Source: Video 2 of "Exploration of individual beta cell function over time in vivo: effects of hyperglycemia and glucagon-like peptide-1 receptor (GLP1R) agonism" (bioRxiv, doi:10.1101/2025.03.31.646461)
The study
The authors follow calcium activity in individual beta cells of mouse pancreatic islets, in culture and after grafting into the eye, to ask how particular cells behave over time. "Leader" cells are those from which calcium waves start.

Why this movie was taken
It belongs to the in vitro work on isolated islets from Ins1Cre:GCaMP6f mice. Beta cells express the calcium sensor GCaMP6f (green, brighter when calcium rises). Islets were infected with an adenovirus carrying PA-mCherry, a protein that is dark until activated by light; infection favours superficial cells. Cells picked as leaders from an earlier calcium recording were targeted with 405 nm light to mark them. Confocal imaging; dark round spots within the green cells are nuclei. Panels, judged from their colours: left, GCaMP (green); middle, PA-mCherry (magenta); right, merge. The printed clock runs from 0 to 73.36 s over 29 frames, about 2.6 s apart if evenly spaced. Scale bar 40 µm. The glucose level and the timing of the 405 nm light are not stated for this movie.

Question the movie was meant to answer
Does 405 nm light change the PA-mCherry signal, and if so when, where and in how many cells?

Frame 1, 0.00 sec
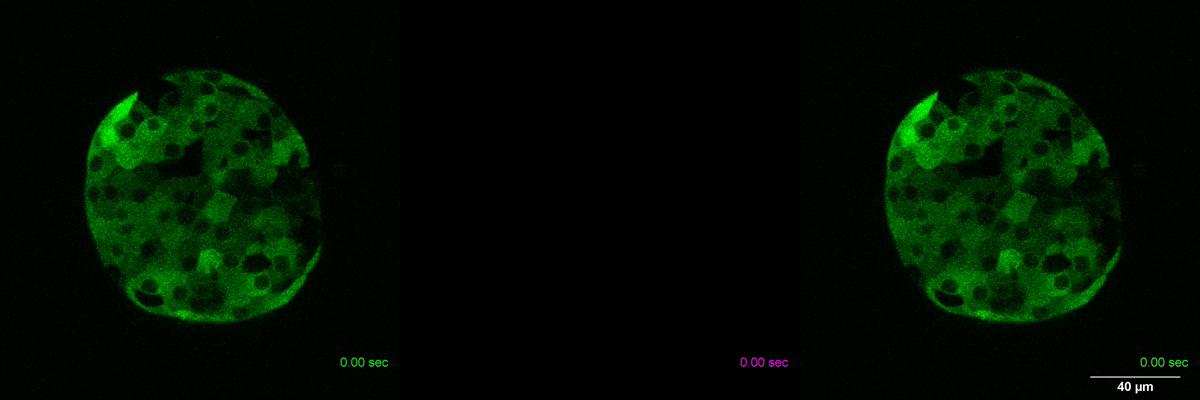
The tissue is an isolated mouse islet, roughly 100 µm across in this optical section and built mostly of tightly packed beta cells. In beta cells generally, glucose metabolism raises ATP, which closes KATP channels. The membrane then depolarises, and calcium enters through voltage-gated channels and triggers insulin release. Connexin36 gap junctions couple neighbours, so calcium rises can spread as waves from leader cells. To find such cells again later, the authors added PA-mCherry, which 405 nm light converts from dark to a lasting fluorescent form. The test is whether that switch can be confined to chosen cells.

At the start, no PA-mCherry signal is detectable anywhere, as expected before activation; this also means infected and uninfected cells cannot yet be told apart. GCaMP6f fills beta-cell cytoplasm and leaves the nuclei as dark round spots. Larger, angular dark gaps are probably cells without the sensor, such as alpha or delta cells, or vascular spaces. Most beta cells are modestly and fairly evenly bright, while a group at one edge and a few single interior cells are brighter. These may hold more calcium or simply more sensor, and one frame cannot separate the two. Nor does it reveal a wave or identify leaders, which were chosen from an earlier recording.

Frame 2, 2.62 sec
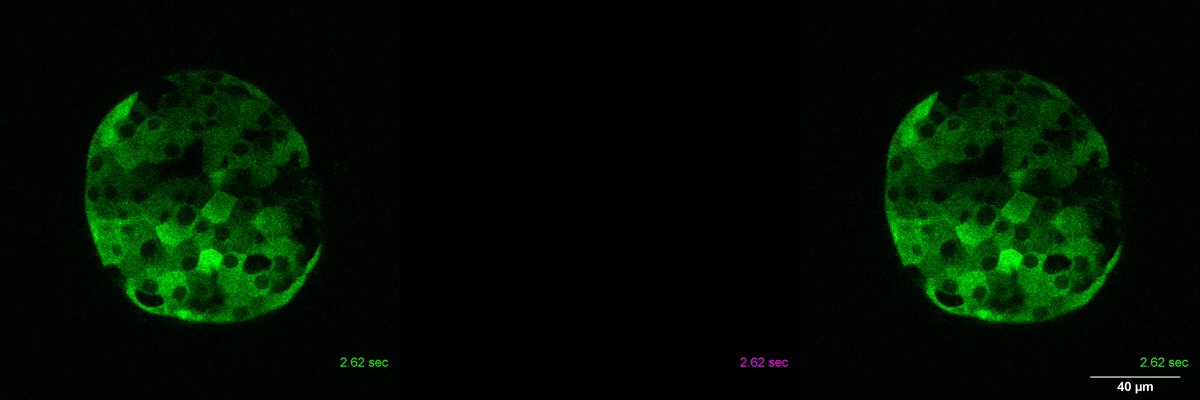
A brief calcium rise begins across the whole width of the islet while this frame is being scanned. GCaMP6f brightens abruptly along a nearly straight line from one side of the tissue to the other, then fades gradually toward the far rim. Tissue anatomy does not predict such a line, but a confocal image is built line by line, so a short burst starting partway through the scan is the likeliest cause. If the lines fill the 2.6 s frame, the burst lasts about half a second. Two angular interior cells, one near the centre and one nearer the far rim, are among the brightest.

The initially bright edge dims, so its own earlier rise has ended. It was scanned before the new burst and could have joined unseen.

The change is too fast for new sensor synthesis, so it reports calcium. Gap-junction coupling probably lets cells across the section rise nearly together, but no leader or direction can be read. PA-mCherry remains undetectable.

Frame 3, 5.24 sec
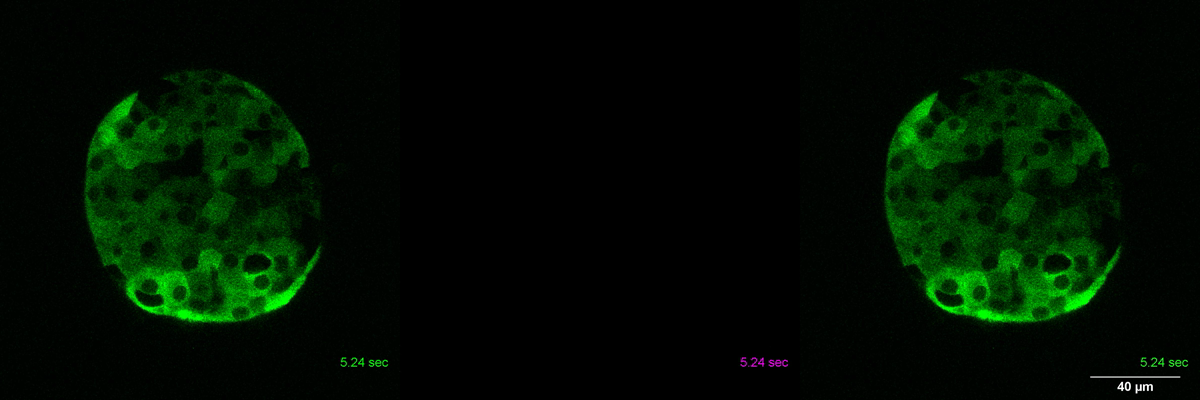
Beta cells fire a second brief calcium burst, about 3 s after the first, and it is caught while the far rim is being scanned. GCaMP6f brightens along another nearly straight front across the islet, now closer to the rim, and everything scanned after it is bright. The interior was scanned just before this front, so it shows only recovery from the first burst. The edge-interior-rim order therefore need not be a wave crossing the tissue; short bursts recurring slightly slower than the frame rate would look the same. A real wave along the scan direction remains possible, but these frames cannot show it.

The interior cells' rapid fading, including the angular pair, shows that much of their earlier brightness was calcium rather than extra sensor. As voltage-gated entry wanes, pumps probably clear calcium into the ER and out of the cell.

PA-mCherry is still undetectable, so both bursts precede any visible photoactivation.

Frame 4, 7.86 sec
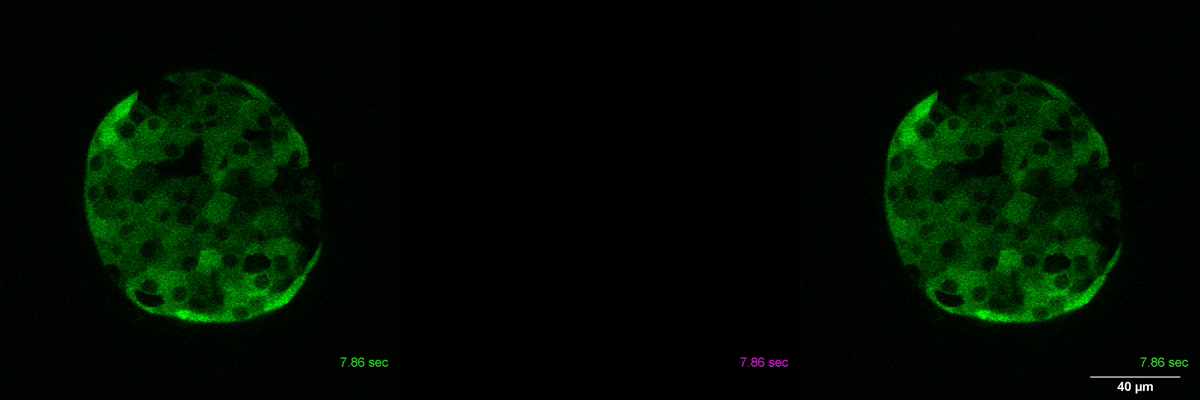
Most of the islet is quiet between bursts, with calcium back near its resting level within one frame of the second burst. GCaMP6f dims most in the rounded cells just inside the far rim, including those bordering the dark gaps, which return close to their starting brightness. Calcium entry there has probably fallen below the rate at which pumps remove it, and GCaMP6f's own release of calcium may slightly delay the visible fall.

Thin strips of beta-cell cytoplasm along the rim stay about 40% brighter than at the start, so sensor amount alone cannot explain them. They may clear calcium more slowly. The last lines scanned also brighten slightly, so a new burst may instead have begun just before the frame ended.

The two angular interior cells barely change, so their remaining brightness could be a resting level set partly by sensor amount. PA-mCherry remains undetectable.

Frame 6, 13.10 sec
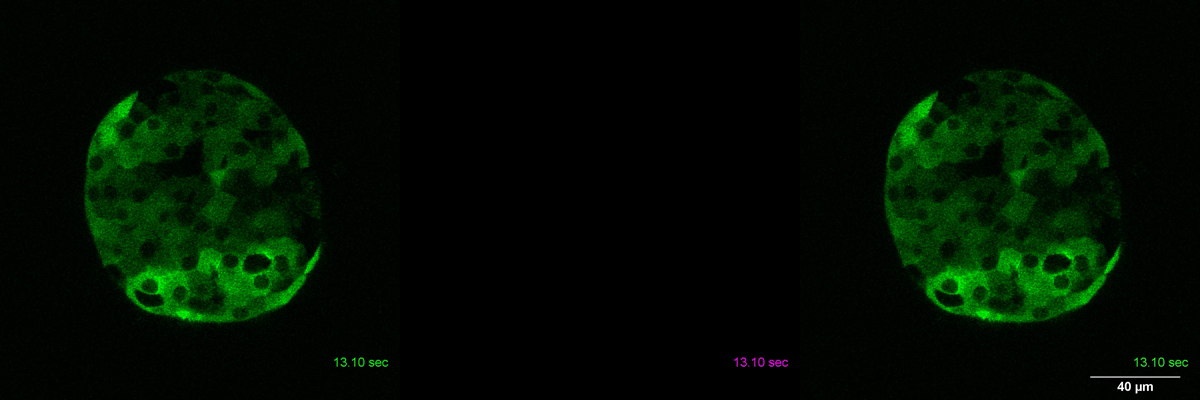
Beta cells fire another brief burst, caught while the scan crosses the far part of the islet. The cells wrapping the dark gaps, which had faded most, are again among the brightest, so their dimming reflected recovery rather than lost sensor. The bright block begins along a nearly straight line across the islet, as in the earlier bursts. That border therefore probably marks when calcium rose during the scan, rather than the limit of a coupled group.

One frame earlier, at 10.48 s, GCaMP6f had brightened by about a quarter at the initially bright edge and faded toward the middle, so a separate burst was probably caught there. The islet is thus active in nearly every frame, and the 8 s between the two far-rim sightings is not its rhythm. Each burst probably reflects voltage-gated calcium entry followed by repolarisation. The small wedge-shaped central cell rises slightly ahead of the front, so single cells also vary.

PA-mCherry remains undetectable, giving no evidence that photoactivation prompted these bursts.

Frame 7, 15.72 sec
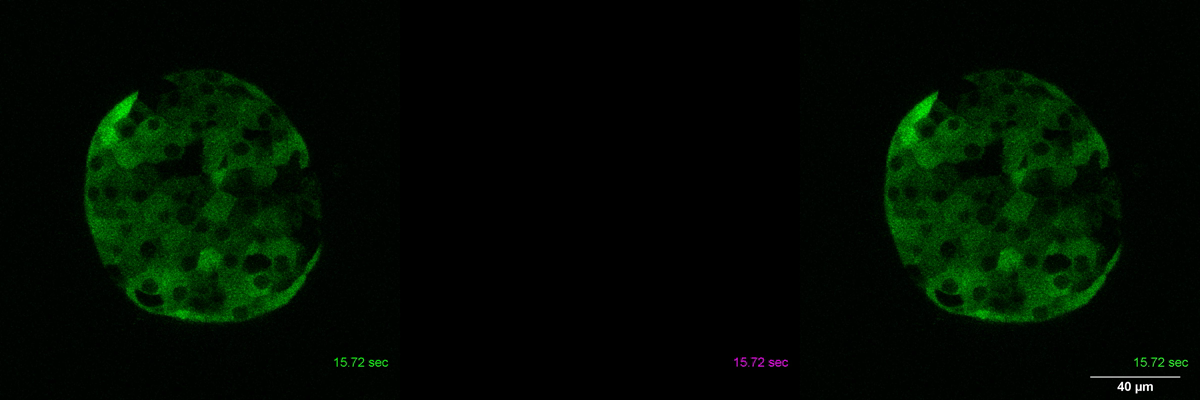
The islet falls quiet after the burst, with no clear new calcium rise in any region. Beta cells across the far block, including those around the dark gaps, are dim again within one frame. A burst that lasts well under a second and a shared return to rest suggest that coupled membranes repolarise almost in step, closing voltage-gated channels while pumps clear calcium.

The angular cell nearer the far rim stays brighter than its neighbours, but it was also brighter in the earlier quiet frame, so extra sensor is more likely than calcium held for longer. The initially bright edge is almost unchanged, which argues against a general loss of signal. The wedge cell keeps its small rise while cells around it stay low, so one cell can remain active in an otherwise resting section.

PA-mCherry remains undetectable, so all the bursts so far occurred without visible photoactivation.

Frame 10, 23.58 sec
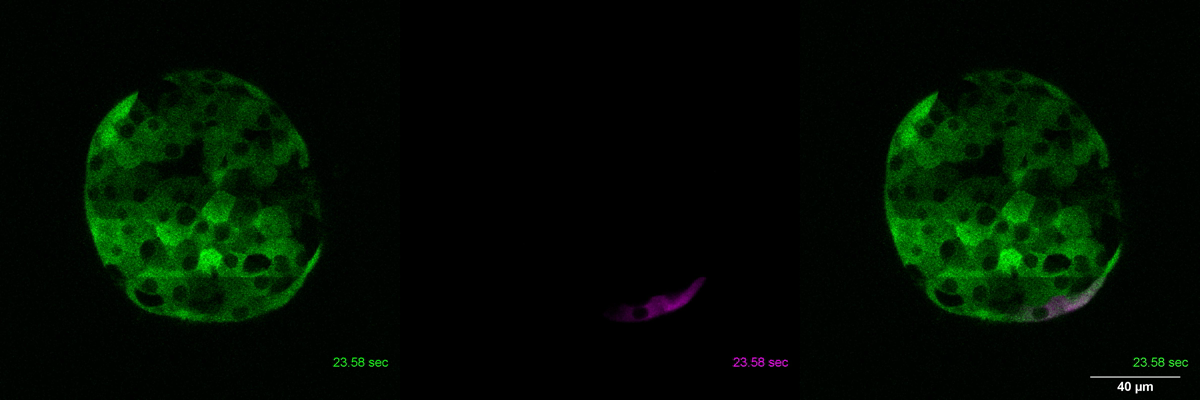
Photoactivation is now visible: PA-mCherry goes from undetectable at 20.96 s to a clear signal by 23.58 s in a strip about 50 µm long at the far rim. So fast a gain means 405 nm light converted protein already made. The signal is strongest in the middle of the strip and weak at both ends, so the light probably hit mainly that part. A round spot nearly free of PA-mCherry matches a GCaMP6f-dark nucleus. No deeper cell lights up, but infection favours the surface, so the light alone may not set this limit.

The scan was probably interrupted for the light: a calcium burst filling the interior stops along one straight line cutting through cells, exactly where the strip begins. Its other border is also nearly straight, as in earlier bursts. It began before the break, so the light did not cause it. At 18.34 and 20.96 s GCaMP6f also brightened at the initially bright edge, first with the wedge cell, probably in further short bursts.

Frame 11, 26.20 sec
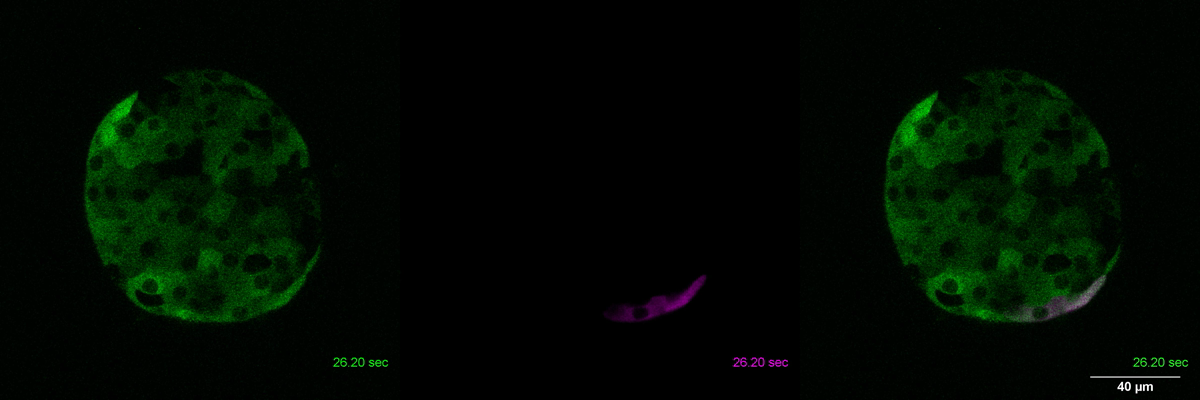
The activated PA-mCherry spreads along the strip. Both ends gain, the far end of the strip's nuclear side roughly doubling, while the middle fades and the total stays almost constant. That is how a soluble protein diffuses through cytoplasm after the light hits mainly one part, and passage around the nucleus suggests those stretches belong to one cell. No other cell becomes marked, as expected for a protein too large to pass through gap junctions.

The islet is quiet. The interior burst, including the angular pair, has ended and the far rim shows no clear new rise. The straight border has vanished, supporting an interrupted scan rather than a real calcium boundary.

Resting GCaMP6f is also about 20% lower in every region, marked or not, starting at the scan break. Such a uniform fall is more likely lost sensor fluorescence or a changed imaging setting than calcium, and it shows no damage confined to the marked cells.

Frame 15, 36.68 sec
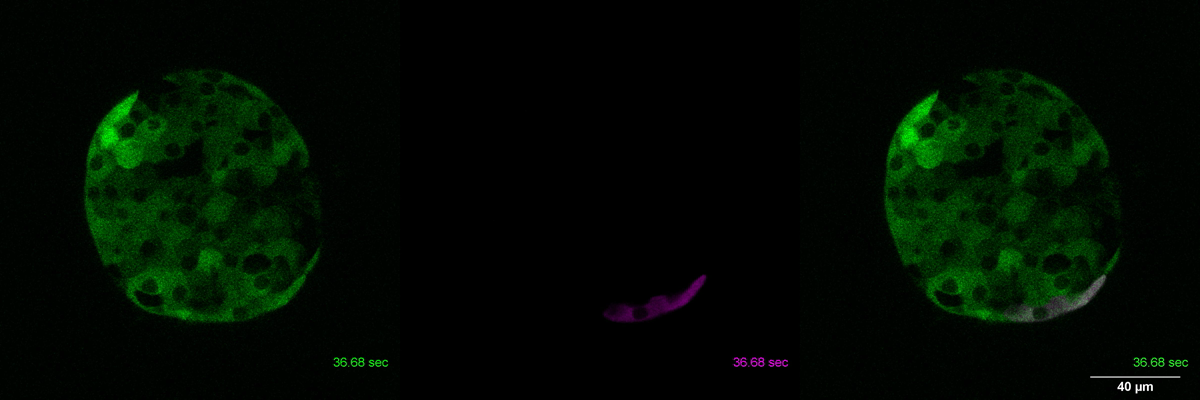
The marked cells take part in a calcium burst. At 31.44 s GCaMP6f rises by about 60% in the PA-mCherry strip and brightens strongly in unmarked rim neighbours, then falls by 34.06 s, so the cells can still raise and clear calcium after the light. They brighten within the same scan as their neighbours, which does not show them leading. The interior looks silent only because it was scanned before the burst began; the front is again nearly straight.

Other bursts are caught at different places. The initially bright edge rises at 28.82 s, fading toward the middle; the wedge cell rises weakly at 34.06 s; and at 36.68 s a cluster at the initially bright edge brightens without its neighbours at the same depth of the scan. That last event looks truly local, so not every burst recruits the whole islet.

PA-mCherry keeps its total signal but has evened out along the strip, dimmer in the middle and brighter at both ends. Diffusion explains this better than bleaching, and no new cells are marked.

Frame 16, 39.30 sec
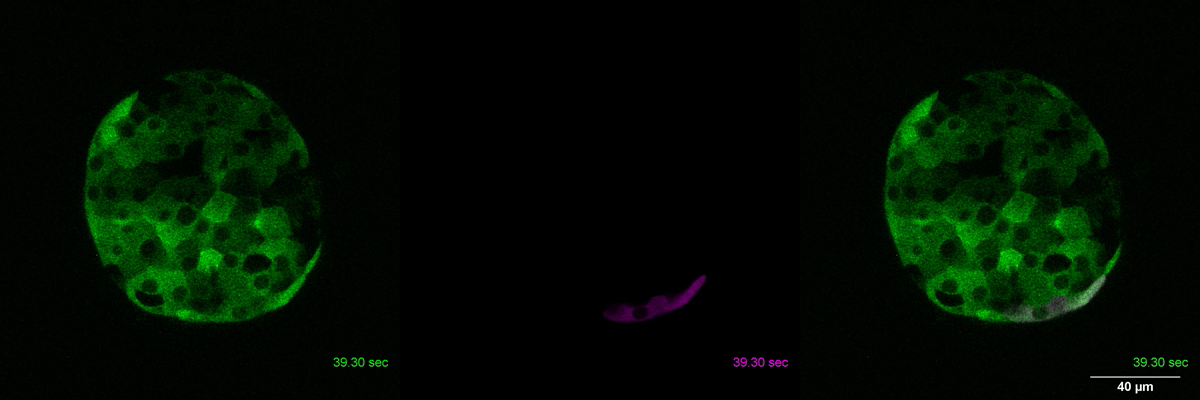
Beta cells across the islet fire a strong burst, and the marked cells join it. GCaMP6f brightens along a nearly straight front across the section, making the angular pair and the central block bright, then fades toward the far rim over about half a second of scanning. The initially bright edge was scanned before the front, so its dimming is recovery from the cluster's activity, not evidence that calcium passed from it to the interior. The cells around the large central gap were likewise scanned too early to show whether they took part.

This is the same band pattern seen at 2.62 and 23.58 s, in many of the same cells. It shows a wide, near-synchronous response from side to side, as expected for coupled cells, but not a recurring route.

The PA-mCherry strip is unchanged in outline. Its GCaMP6f rises by about a third, much like unmarked cells at the same rim, so activation has not silenced or isolated the marked cells.

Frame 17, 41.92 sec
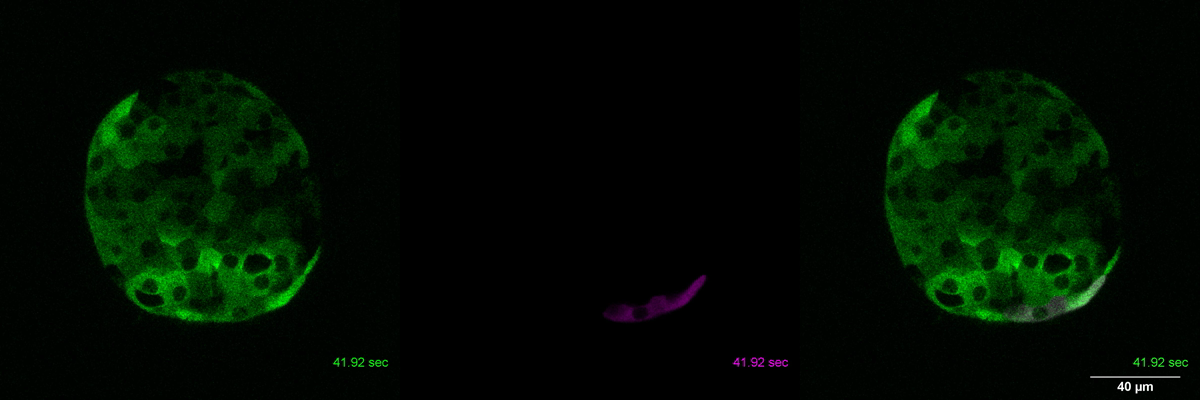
Beta cells fire again within about 3 s, this time caught as the scan nears the far rim. GCaMP6f brightens around the crescent-shaped and oval gaps, while the central block, scanned just before, shows only recovery. One interior cell is bright in only its lower part, cut across along the burst's front. A cell-wide calcium rise would not stop at such a line, so that cell probably rose while the laser was crossing it. This supports a timing explanation for the apparent move from interior to rim, over activity handed from one region to the other.

The angular cell nearer the far rim lies within the scanned burst and is bright for that reason, on top of its usual high resting signal, so it need not bridge two regions.

PA-mCherry keeps its outline with no newly marked cells. GCaMP6f in the strip rises by about half toward its brighter end and less toward the other, much like unmarked rim cells, so the marked cells fire with the burst without visibly leading.

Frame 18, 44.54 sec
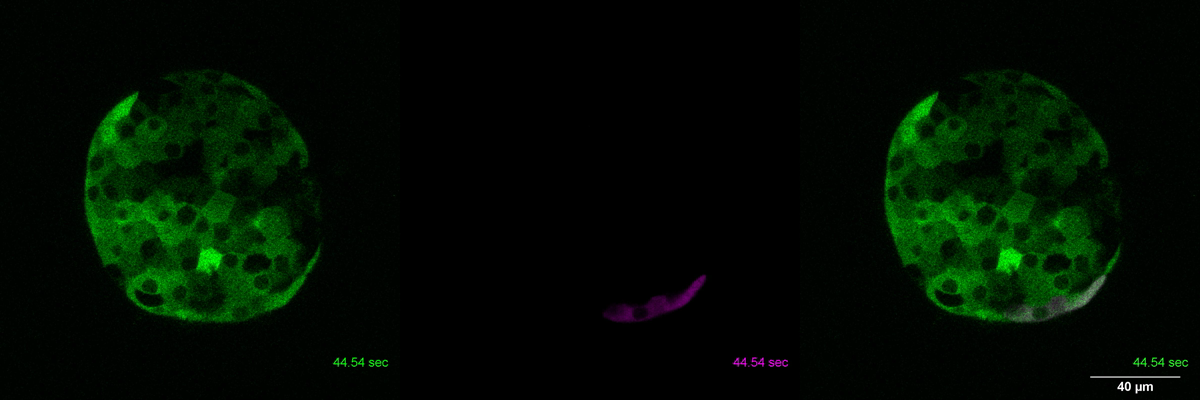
Another burst follows after only 2–3 s, again caught across the interior. GCaMP6f brightens from a nearly straight front through a band of interior cells, then fades toward the far rim. The far rim is below its previous level because it was scanned later in the burst, already in decline. The last three frames thus hold three bursts in about 5 s, each seen in whichever cells were being scanned, so intervals counted within one region would miss many of them.

The angular cell nearer the far rim far outshines its neighbours. Its signal is more than double that in recent quiet frames, so its calcium truly rose, and it is probably a strong responder that also carries more sensor. It is not evidence for a bridge, because the two regions were sampled at different times.

PA-mCherry keeps its outline with no new cells marked. The strip's GCaMP6f is still about a fifth above its recent quiet level, as in unmarked rim cells, so the marked cells share the burst's decline.

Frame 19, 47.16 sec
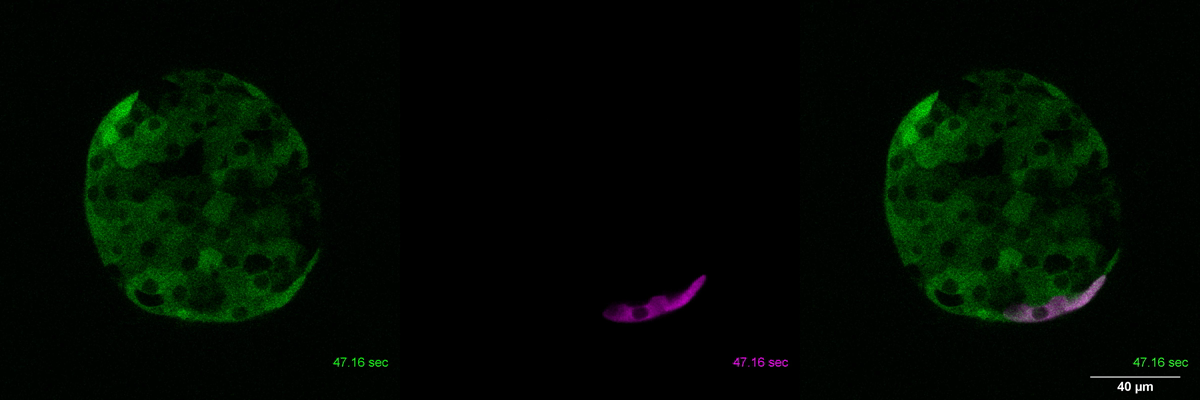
The marked cells gain a second step of PA-mCherry signal. Its mean in the strip rises about 1.8-fold within one 2.6 s frame, in the same outline and with no new cells marked. New synthesis would be too slow, so a second 405 nm exposure probably converted protein the first had left dark. The gain is nearly as large as the first, so the convertible pool was far from used up. The middle of the strip again gains most, and the nucleus, still darker than the cytoplasm, now brightens too. PA-mCherry in other settings can be activated in nuclei, although signal from cytoplasm above or below may contribute here. The tissue has not shifted, so a focus change is unlikely.

The islet is otherwise quiet. GCaMP6f falls across the interior, most steeply in the angular cell nearer the far rim, and no region shows a burst while it is scanned. Unlike the first exposure, this one brings no lasting islet-wide drop in resting GCaMP6f. The marked strip shows no calcium surge with its gain in PA-mCherry.

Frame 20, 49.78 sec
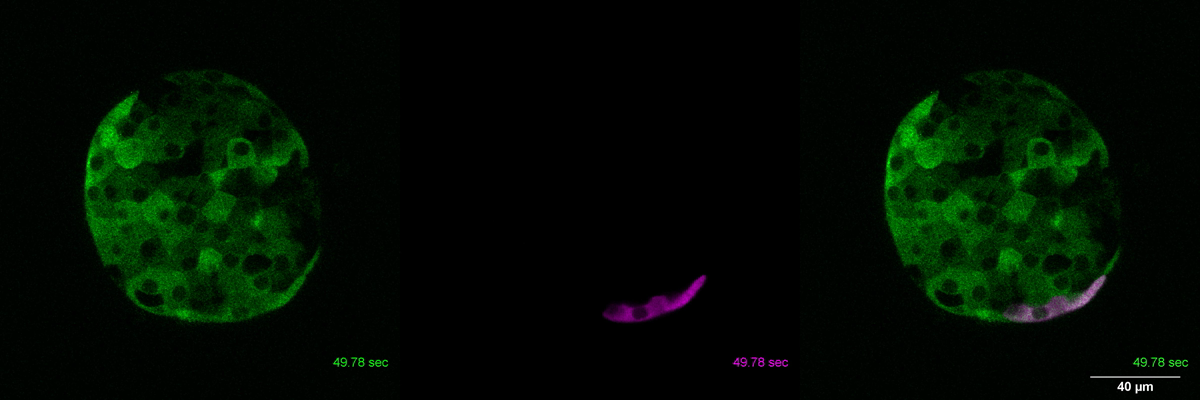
Beta cells fire a burst that is caught from just inside the initially bright edge down through the interior. Its start runs almost straight across much of the islet, so cells nearer that edge look silent because they were scanned too early. Within the band the response is uneven. GCaMP6f roughly doubles in the central wedge cell and in a cell with a clear dark nucleus beside it, and rises strongly in a rounded cell near the edge and an interior group, while some adjacent cells change less. Cells at the same depth of the scan are compared almost simultaneously, so coupling does not make them respond equally; excitability, timing or sensor amount may differ.

The angular cell nearer the far rim rises by about a third, having been scanned later in the burst.

PA-mCherry holds its second-step total while spreading again from the middle toward both ends of the strip, as after the first step. The marked strip and far rim brighten only slightly, but the scan reached them about a second after the front, when calcium had probably fallen.

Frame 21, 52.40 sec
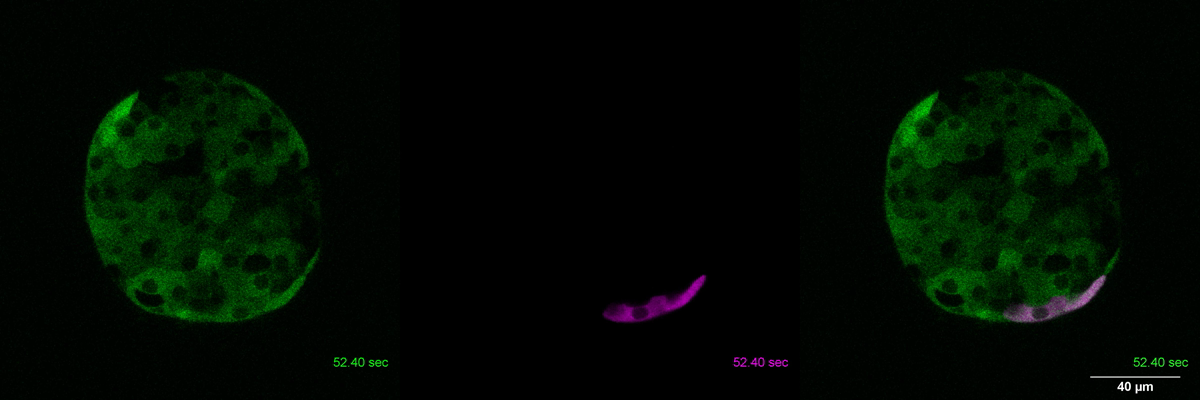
The islet is quiet again, with no burst caught in any part of this scan. GCaMP6f falls in the wedge cell, the angular cell nearer the centre, the interior group, the rounded cell and the initially bright edge. The cell with the clear dark nucleus fades almost into its neighbours, so its bright ring was mostly calcium, not extra sensor. The angular cell nearer the far rim also returns to its resting brightness.

The beta cells around the crescent-shaped gap dim slightly rather than rise, so no rim activity follows the interior burst here. That is expected if each frame samples separate short bursts and their gaps, rather than a relay moving from interior to rim. Resting brightness matches the other recent quiet frames, which argues against progressive damage or signal loss.

PA-mCherry keeps its outline and total and adds no new cells, while its ends brighten slightly further as the activated protein continues to even out. The marked strip shows no calcium rise.

